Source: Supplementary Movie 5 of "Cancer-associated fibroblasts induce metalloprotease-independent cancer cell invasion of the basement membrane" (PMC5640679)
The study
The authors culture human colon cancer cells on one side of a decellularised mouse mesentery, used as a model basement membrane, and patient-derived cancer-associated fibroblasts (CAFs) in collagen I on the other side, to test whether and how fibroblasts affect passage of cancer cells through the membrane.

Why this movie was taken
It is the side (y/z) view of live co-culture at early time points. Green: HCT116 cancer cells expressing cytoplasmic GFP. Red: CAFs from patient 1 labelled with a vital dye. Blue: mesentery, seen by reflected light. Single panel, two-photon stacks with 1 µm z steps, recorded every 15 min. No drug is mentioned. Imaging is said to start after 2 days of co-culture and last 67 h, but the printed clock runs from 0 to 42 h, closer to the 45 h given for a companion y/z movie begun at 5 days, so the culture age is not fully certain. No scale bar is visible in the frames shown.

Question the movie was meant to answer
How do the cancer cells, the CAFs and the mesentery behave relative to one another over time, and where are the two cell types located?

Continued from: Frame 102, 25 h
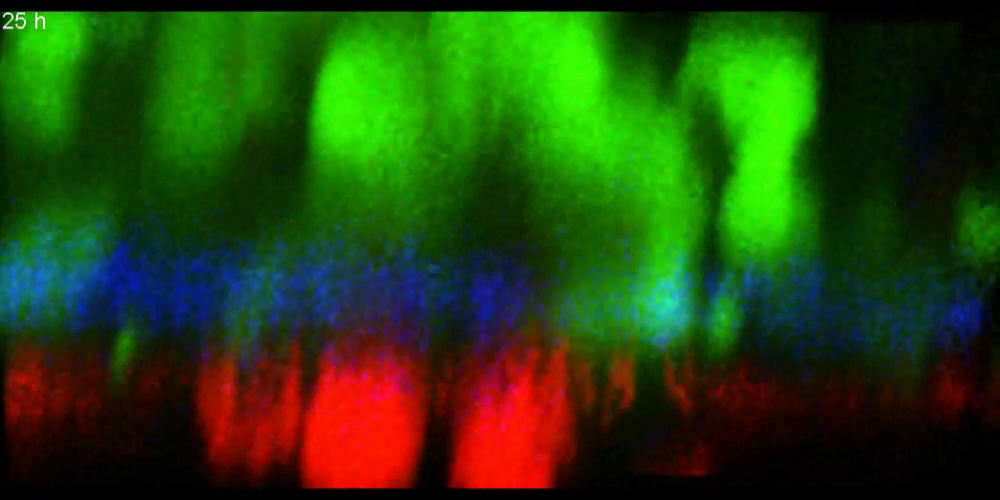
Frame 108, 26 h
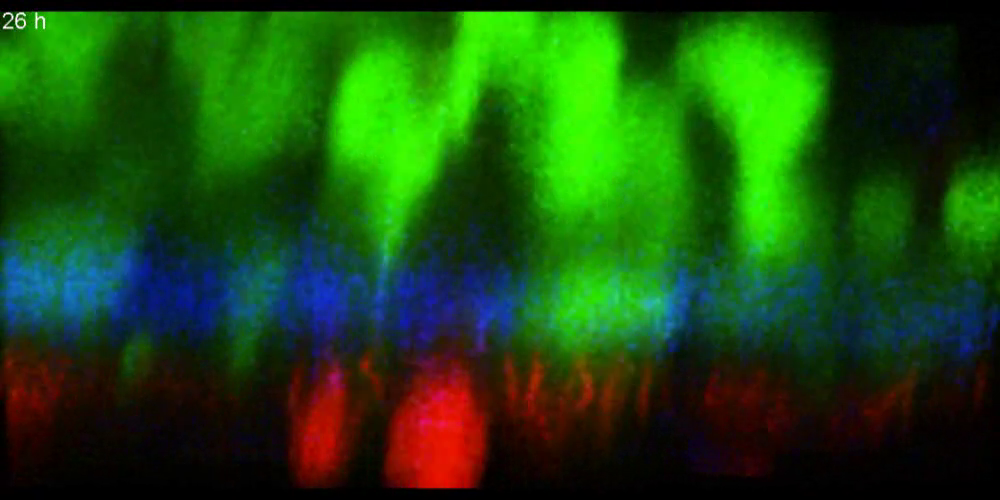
The HCT116 foot right of the former CAF pair grows into a broad cytoplasmic body that moves into the weak-reflection patch and settles there. It fills leftward from the original foot, which stood in better-reflecting matrix, mostly within the first hour. GFP in the patch rises several-fold between 24 and 26 h, while the small neighbouring GFP body fades and the arched column to the cell above dims. Cytoplasm probably flowed toward the place of least resistance, but whole-cell entry remains unproven without a nuclear marker. Beneath it, the right-hand CAF gives way to slender fingers, by spreading or by leaving the section.

The cancer cell above the left-hand CAF abruptly drives in a spike, narrows and largely withdraws it, then tapers back in as a thin thread. The spike forms while the CAF is still beneath; as that CAF slides right and a dimmer one follows, the returning thread ends above the gap between them. CAF contact therefore isn't sustaining it, though traction could still contribute.

The second left GFP spike now reaches clearly below the reflective matrix where that dimmer CAF had been, strengthening it as an exit by a process. No cell body has clearly crossed.

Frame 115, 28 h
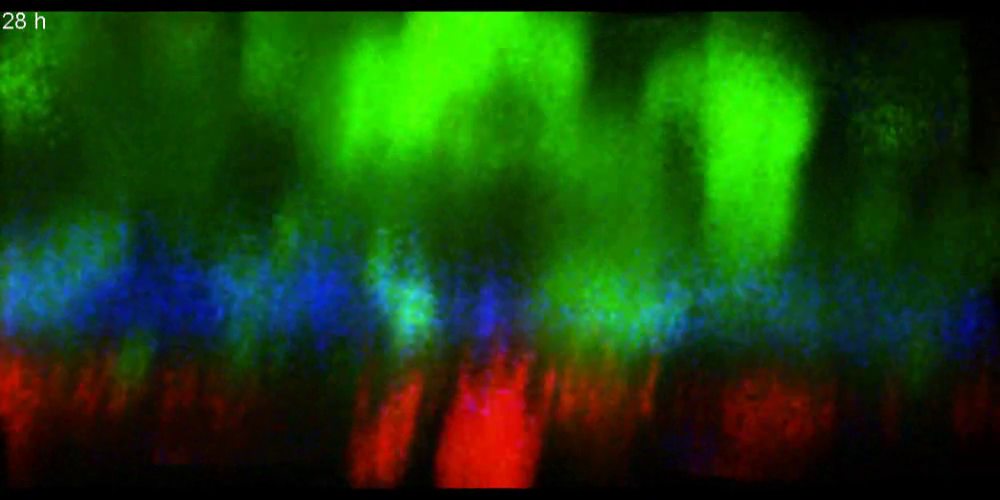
The HCT116 cells start a new entry above the left-hand CAF, this time through a small lobe that first waits at the mesentery's upper face. The parent's thread shortens and its bulk draws upward, leaving a faint GFP patch that persists for about an hour, then rounds and brightens. Within the last 15–30 min it becomes a slanted body reaching the lower matrix edge. Stored cytoplasm was probably pushed into a gap, though a separate process entering the section is possible. Reflection accompanies the body, from carried matrix or the cell's own scatter, so no open hole is evident.

Both large CAFs migrate steadily rightward beforehand, bringing the left one beneath this site before entry. Here CAF arrival precedes entry, unlike the withdrawals noted earlier, so its effect isn't consistent.

To the right, the broad GFP body stalls and dims late while CAF fingers shift and multiply beneath it. The leftmost spike persists and the second fades. No cell body has clearly crossed.

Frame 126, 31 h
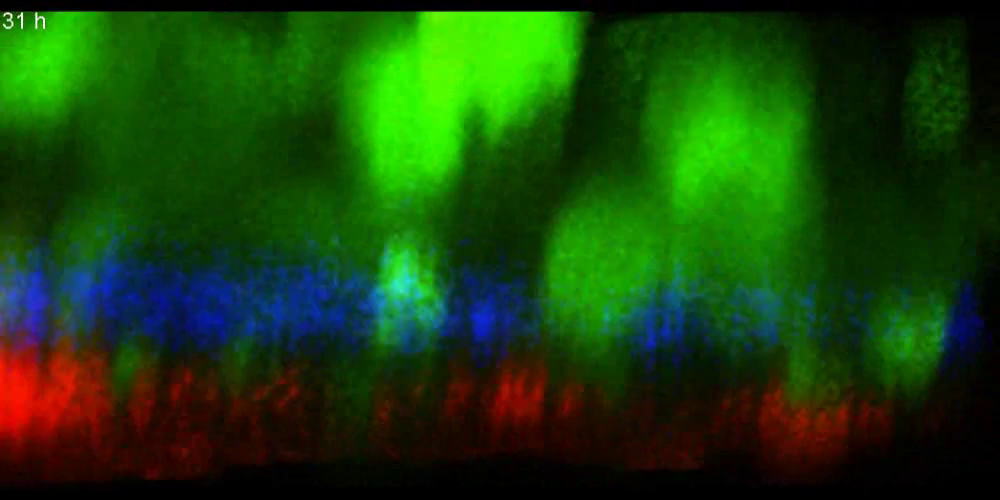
HCT116 cells now enter at several sites, and entry continues after the paired CAFs leave. Those CAFs shrink from the underside within about 30-45 min, leaving slender fingers, either by migrating out of the section or by spreading. The lobe above them then fills the mesentery as a wedge, its tip dipping below the matrix around 30 h, before narrowing and drawing back by 31 h. A bright CAF process appears beside the tip only during withdrawal, so sustained large-CAF contact isn't needed for filling.

To the right, the stalled GFP body recovers, rounds and swells above the upper face, with a dim tail below. Reflection fades within its left part, suggesting displaced matrix, though scattering could contribute.

At the far right, a GFP streak appears abruptly around 30 h and by 31 h is a rounded body bulging past the lower matrix edge, probably cytoplasm pushed through a gap. Nearby, another GFP tip meets the CAF. These are the strongest exits so far, but whole-cell crossing remains unproven.

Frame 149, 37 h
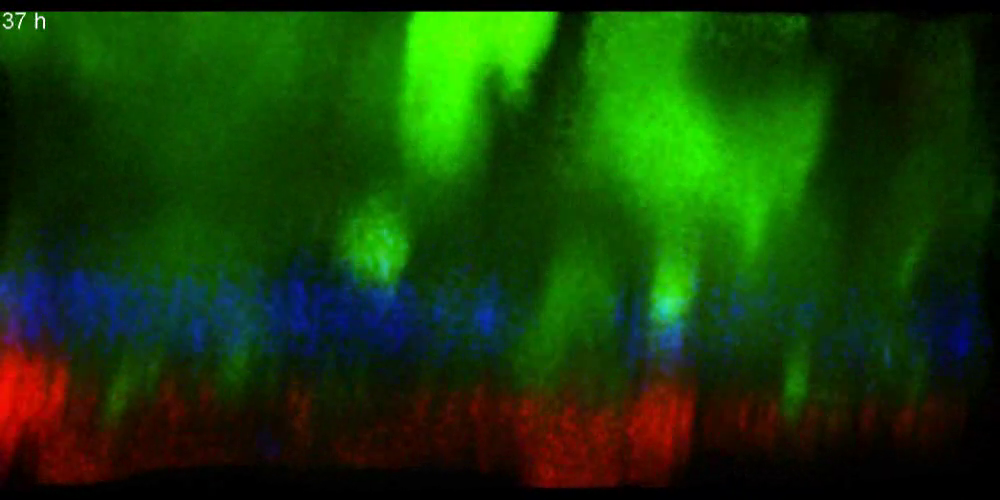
HCT116 cytoplasm now plugs the weak-reflection patch from face to face, and the mesentery there loses nearly all its reflection. The rounded body elongates through the full depth of the patch at 32–33 h, its tail passing the lower edge. It rises again by 35 h and later tapers toward the CAFs. Reflection falls to about a twentieth of the well-reflecting sheet over a stretch about one large-CAF width across, while the bright matrix beside it holds. GFP filled this patch more brightly at 26–30 h with less loss, so simple shadowing by the cell is unlikely. Opening, thinning or local tilt could all do this.

Elsewhere, even long entries remain reversible. The lobe that was narrowing at 31 h refills by 32 h, stays until about 35 h, then shrinks to a small round body on the upper face by 37 h, above continuous reflection. The far-right bulge lengthens into a column, thins to a stalk joined to a cell above and nearly vanishes, so it was probably a process.

To its left, a GFP spot grows from 32 h, dims, then re-forms as a column; the CAF migrates under it only after entry began. Thin GFP tips persist on the CAF side; no cell body has clearly crossed.

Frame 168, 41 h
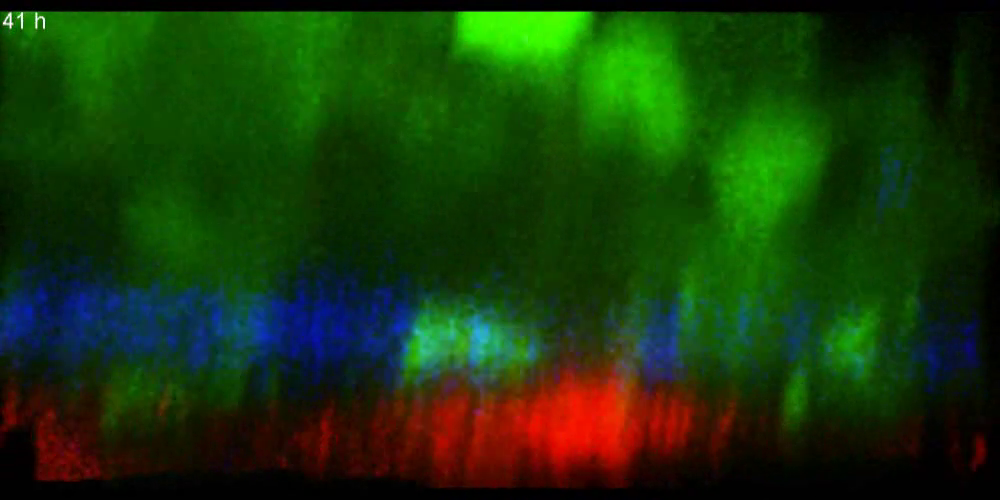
HCT116 GFP appears as a broad, flat layer beneath the mesentery at the far left around 40 h, the strongest sign yet of cancer-cell material on the CAF side. It arises in a single step around the older spikes and spans roughly two large-CAF widths. It is brighter than the GFP within the sheet above it, so axial blur from the upper face cannot explain it. By 41 h it has dimmed. A cell spreading under the membrane or several fanned processes would fit; without a nucleus to follow, I can't call it a crossed cell.

In the gap, the dim column fills by about 37.5 h into a compact body tapering toward the CAFs, then widens and fades by 39.5 h. GFP persists in the neighbouring process, which thins to a thread by 41 h. The CAFs gather mainly from about 39 h, after this filling peaked, and end pressed up beneath the gap. Weak reflection returns there, to about a fifth of that in the flanking sheet, so the gap may be partly closing. Late on, a new GFP body appears abruptly within the matrix at the gap's left edge, with no clear link upward; CAF traction could favour entry there, but it may have moved into the section.

At the far right, GFP streaks come and go. The slim tip persists without enlarging.

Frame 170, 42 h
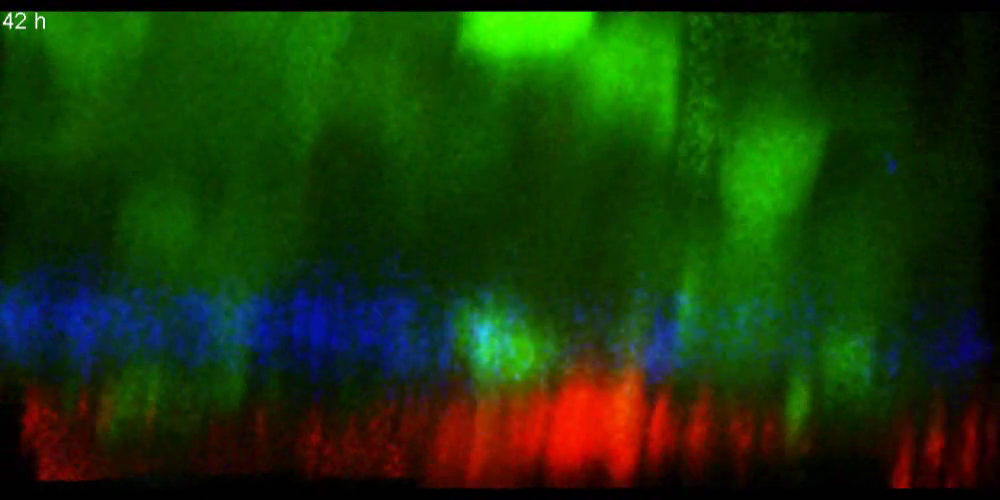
The HCT116 body in the gap stays inside the mesentery and gathers into a compact, rounded form beside the CAF mass. Its left part loses more than half its GFP, while its rounded right side brightens and lies low in the sheet, close to the CAFs but not beyond the matrix. Cortical contraction could round up cytoplasm trapped in the gap, or a whole cell may be lodged there; still no GFP link to the cells above is distinct. The matrix pattern is unchanged in this step, so the cell itself probably moved rather than the section.

The CAFs stay packed beneath, and one edge of the mass sharpens into an upright process against the gap's opposite margin. More slender CAF fingers appear to the right, consistent with probing or pulling. The far-right GFP body dims, while the slim tip and the dimmed GFP at the far left persist on the CAF side.

Over 42 h, the CAFs remain essentially on the underside, while the cancer cells repeatedly enter the matrix, and the mesentery's weak patch opens into a gap that only partly recovers. Thin processes, and late on a broad layer of cancer-cell GFP, lie beyond the sheet. CAF arrival has no consistent effect on entry, and no whole-cell crossing is established in this section.

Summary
HCT116 cells and CAFs share a basement membrane from opposite faces. At 0 h, cancer cells lie above the mesentery, one pressed into its upper part, and a large CAF contacts the underside beneath a weakly reflecting patch. From about 4 h, cancer cells push cytoplasm into the matrix as processes or bodies that later empty. One stretch beside a CAF was entered at 7–11 h, filled around 15 h and 18 h, partly refilled near 19–20 h, and held only a thread by 21 h. It was entered again nearby at 28–36 h. At 25–26 h a broad body moved into the weak patch. From about 31 h that patch lost nearly all its reflection while cytoplasm plugged it; about a fifth of the flanking level had returned by 42 h. Thin GFP tips stayed on the CAF side for many hours, and around 40 h a broad GFP layer appeared there. CAFs slid along the underside, extended fingers and massed beneath the gap. Probably actin pushing and contraction drive the filling and emptying; neither was measured. No whole-cell crossing was established.

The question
The movie answers this partly. It clearly shows location: HCT116 cells mostly occupy the upper face and CAFs the underside throughout (0, 12, 21, 26 and 42 h). Cancer cytoplasm repeatedly enters the matrix (15, 26 and 42 h). The slim tip present from about 30 h and the broad layer at 40 h have their own GFP peaks below the sheet, so blur from above cannot explain them, but they are not shown to be whole cells. In the companion movie begun at 5 days, compact GFP bodies do lie below the sheet, so this view can reveal crossing. The mesentery keeps its lateral pattern, apart from the patch that deepens into a gap; reflection alone cannot tell degradation from stretching or tilt. CAF position has no consistent relation to entry: contact accompanied both refill (18 h) and withdrawal (21 h), and CAF arrival preceded entry at 28 h. Without a CAF-free control, the movie cannot show that CAFs cause passage.

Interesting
Cancer cells return to the same stretch of matrix, filling and withdrawing over 7–37 h. Yet the entry shifts sideways by up to about two-thirds of a CAF width between 13 and 18 h while the matrix pattern stays still, so one fixed pore is unlikely. A nucleus too stiff to follow could still explain the withdrawals. In another model, extending and retracting protrusions cross the basement membrane before the nucleus, through holes smaller than the nucleus (PMC10605924). I am fairly confident of the cycling, less of its cause. A nuclear label, full 3D tracking and lamin A/C knockdown would test this.

The weak patch holds its place for 42 h while CAFs come and go, and its reflection falls from over half that of the flanking sheet to about a twentieth at 34–37 h. The large CAFs had left its underside before the steepest loss, which came after cancer cytoplasm had filled the patch, so the cancer cell may help open a pre-weakened site. I am moderately confident it isn't a CAF shadow, less that it is a hole. Laminin and collagen IV labelling, with protease and contractility inhibitors in parallel, could separate thinning, digestion and pulling.

CAF fingers often sharpen after cancer entry starts, and the CAF mass gathered near the gap after an earlier filling. CAFs might sense invading processes or the strain they cause. My confidence is low. Matrix beads for traction mapping, and ablation of a CAF or cancer process, could establish the order of response.

